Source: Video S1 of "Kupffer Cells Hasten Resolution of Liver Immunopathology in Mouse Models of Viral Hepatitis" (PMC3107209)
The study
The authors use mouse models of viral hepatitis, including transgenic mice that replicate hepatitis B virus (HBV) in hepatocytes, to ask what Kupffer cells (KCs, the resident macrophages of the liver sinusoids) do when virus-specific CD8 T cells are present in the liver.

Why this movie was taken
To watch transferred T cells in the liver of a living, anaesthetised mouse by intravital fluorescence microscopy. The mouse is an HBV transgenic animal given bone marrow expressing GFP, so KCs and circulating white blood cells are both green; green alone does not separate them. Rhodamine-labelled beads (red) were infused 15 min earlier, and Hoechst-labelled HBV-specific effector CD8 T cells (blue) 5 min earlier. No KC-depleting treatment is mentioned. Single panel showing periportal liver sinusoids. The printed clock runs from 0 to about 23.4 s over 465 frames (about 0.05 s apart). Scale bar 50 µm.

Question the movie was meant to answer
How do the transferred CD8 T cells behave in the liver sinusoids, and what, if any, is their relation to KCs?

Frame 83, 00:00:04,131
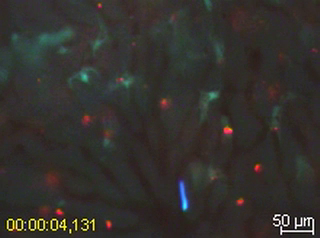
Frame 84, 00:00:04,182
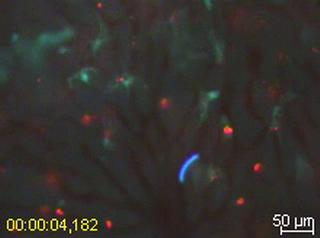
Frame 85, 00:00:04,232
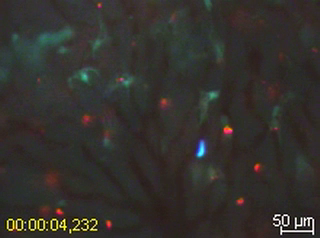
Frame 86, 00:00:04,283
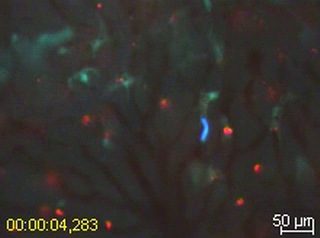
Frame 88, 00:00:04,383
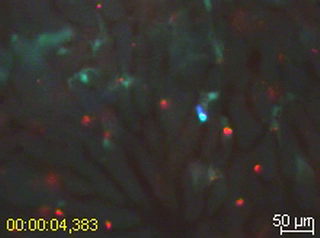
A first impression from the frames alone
A flow-borne CD8 T cell makes a two-step stop on a probable Kupffer cell, holds for 2.3 s, then leaves within one frame. The Hoechst T cell arrives at about 0.5-0.8 mm/s. It stops at the stem tip for about 0.1 s, shifts about 19 µm, holds at the bend from 4.43 to 6.75 s, and is a moving streak by 6.80 s. The notes put the GFP leukocyte pauses at about 0.2-0.5 s, so this hold stands out. Inference: a weak-bond tether, wedging beside the macrophage, or an early reversible docking state shorter than firm adhesion. One event and a projection cannot prove contact or antigen dependence.

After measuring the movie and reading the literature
T cell briefly stops beside a liver macrophage
One of two trackable blood-borne killer T cells in this movie stops for about 2.4 seconds on or beside a green liver cell that is probably a Kupffer cell and is then swept away; this is the brief contact the authors filmed the movie to show, and its cause cannot be told from one event.

What cannot be tested comes first. These movies cannot show that the two cells touch, that the green cell is a Kupffer cell, that antigen matters, or that Kupffer cells are needed for the stop. That would take depth, a marker, blockade, antigen-negative T cells and dwell times with and without Kupffer cells. S2 and S3 carry no Kupffer cell label.

What is seen is clear. Of two trackable Hoechst-labelled CD8 T cells, one enters as a streak at about 0.4-0.9 mm/s, appears as a round spot at the tip of a fixed, branched GFP cell for about 0.1 s, moves 18 µm to that cell's bend and stays for 2.37 s, frames 89-135. In frame 136 it is a streak again, and it then blurs as if leaving focus. The other T cell passes a different green structure without stopping, and detected green pauses last at most 0.45 s. No other cell offered a usable passage along the same path.

One detail was missed. At frame 124 the held cell shifts about 1.6 µm downstream relative to four lodged beads, while the green cell's bar stays put. Both edges move, the leading one more, and sharpness is nearly unchanged. A slip under flow load is my inference.

Several measurements went against wider readings. The tissue jerks at 1.58 Hz, and the slip and release fall within one frame of a jerk, but earlier jerks gave no obvious slip and only 1 of 8 green pause ends fits. Breathing-timed release is not supported. In Kupffer cell-depleted S3, two blurred cells first scored as pausing at one spot turn out to keep moving slowly when re-measured. One in-focus T cell creeps and then holds for over 10 s. Long holds therefore occurred in a Kupffer cell-depleted animal, but I verified no brief stop-and-release there. Wedging, endothelial adhesion and Kupffer cell adhesion all remain possible.

The source paper already reports the finding. Text and the Video S1 legend say that about 30% of visualized T cells arrest and transiently contact Kupffer cells for 5±1 s, with this movie as the example. The 2.4 s hold is shorter than that mean but of the same class. Figure 1D covers only sticking of 30 s or more; Figures S1 and 9 add no short dwell times. What is left as new is the two positions and the slip, in one cell. The observation is confirmed, the mechanism open, the novelty low.

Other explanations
1. Mechanical wedging at the bend or beside the KC body (about 35%). For: stops fall at the stem tip and bend, release is abrupt, slip lengthens the cell slightly. Against or missing: lumen not resolved. S3 (KC-depleted by its legend) does not establish it: 1 in-focus T cell creeps for about 3 s and then holds over 10 s, and 2 blurred cells that a thresholded tracker scored as 1.0 and 1.2 s stops proved to keep moving, about 22 and 28 px along the same route, when re-measured. So 0 verified brief stop-and-release events without KCs.
2. Adhesion to endothelium or platelets, with KC overlap only in projection (about 20%). For: sticking of 30 s or more is 29.2% with and 27.1% without KCs; review evidence for platelet docking. Against: this concerns firm sticking, not 2 s holds.
3. Antigen-dependent KC contact (about 5%). LCMV-specific cells stuck in under 5%, but that is not KC contact.
4. Release timed by breathing. Tissue jerks at 1.58 Hz. The slip is 0 frames and the release 1 frame from a jerk (chance for both about 0.06, chosen after seeing them); jerks at 96 and 109 gave no obvious slip, and only 1 of 8 green pause ends is within 1 frame of a jerk. Not supported.
5. Artefact (under 1%): no repeated frames, drift corrected.

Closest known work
PMC3107209 (source, opened by keyword passages): nearest. Same movie and event class, transient CD8 T cell arrest and KC contact of 5±1 s; left over are only the two positions and the 1.6 µm slip, in one cell.
PMC7527534 (review, opened by keyword passages): HBV-specific effector CD8 T cells dock on platelets and then crawl; longer-lived.
PMC5958313 (opened by keyword passages): CD8 T cell arrest in Listeria-infected liver, antigen-dependent only far from foci; migrating cells, not flow-borne stops.
PMC2409446 (opened in full): leukocytes halted in sinusoids, by washout and phenotype; no live dwell times.
PMC7330839 and PMC8459394 (not opened, abstract openings only): KCs in T-cell adhesion and antigen presentation.

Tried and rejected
Repeated or spliced frames: none.
Drift or defocus as cause of the slip: rejected with four beads, the GFP bar, both cell edges and sharpness.
Visible change of the GFP cell: its bar does not move, outline similar before and after.
Flow interruption upstream: no clear change, weak measure.
Same-path control: none usable.
Breathing-timed release: not supported.
Brief KC-independent stops in S3: my first report claimed these; re-measuring the two blurred cells shows slow travel, so the claim is withdrawn.
S2 against S3 dwell times: tracker fragmented on blur and changing brightness, not used as statistics; the first run failed.
Literature: no closer paper found.

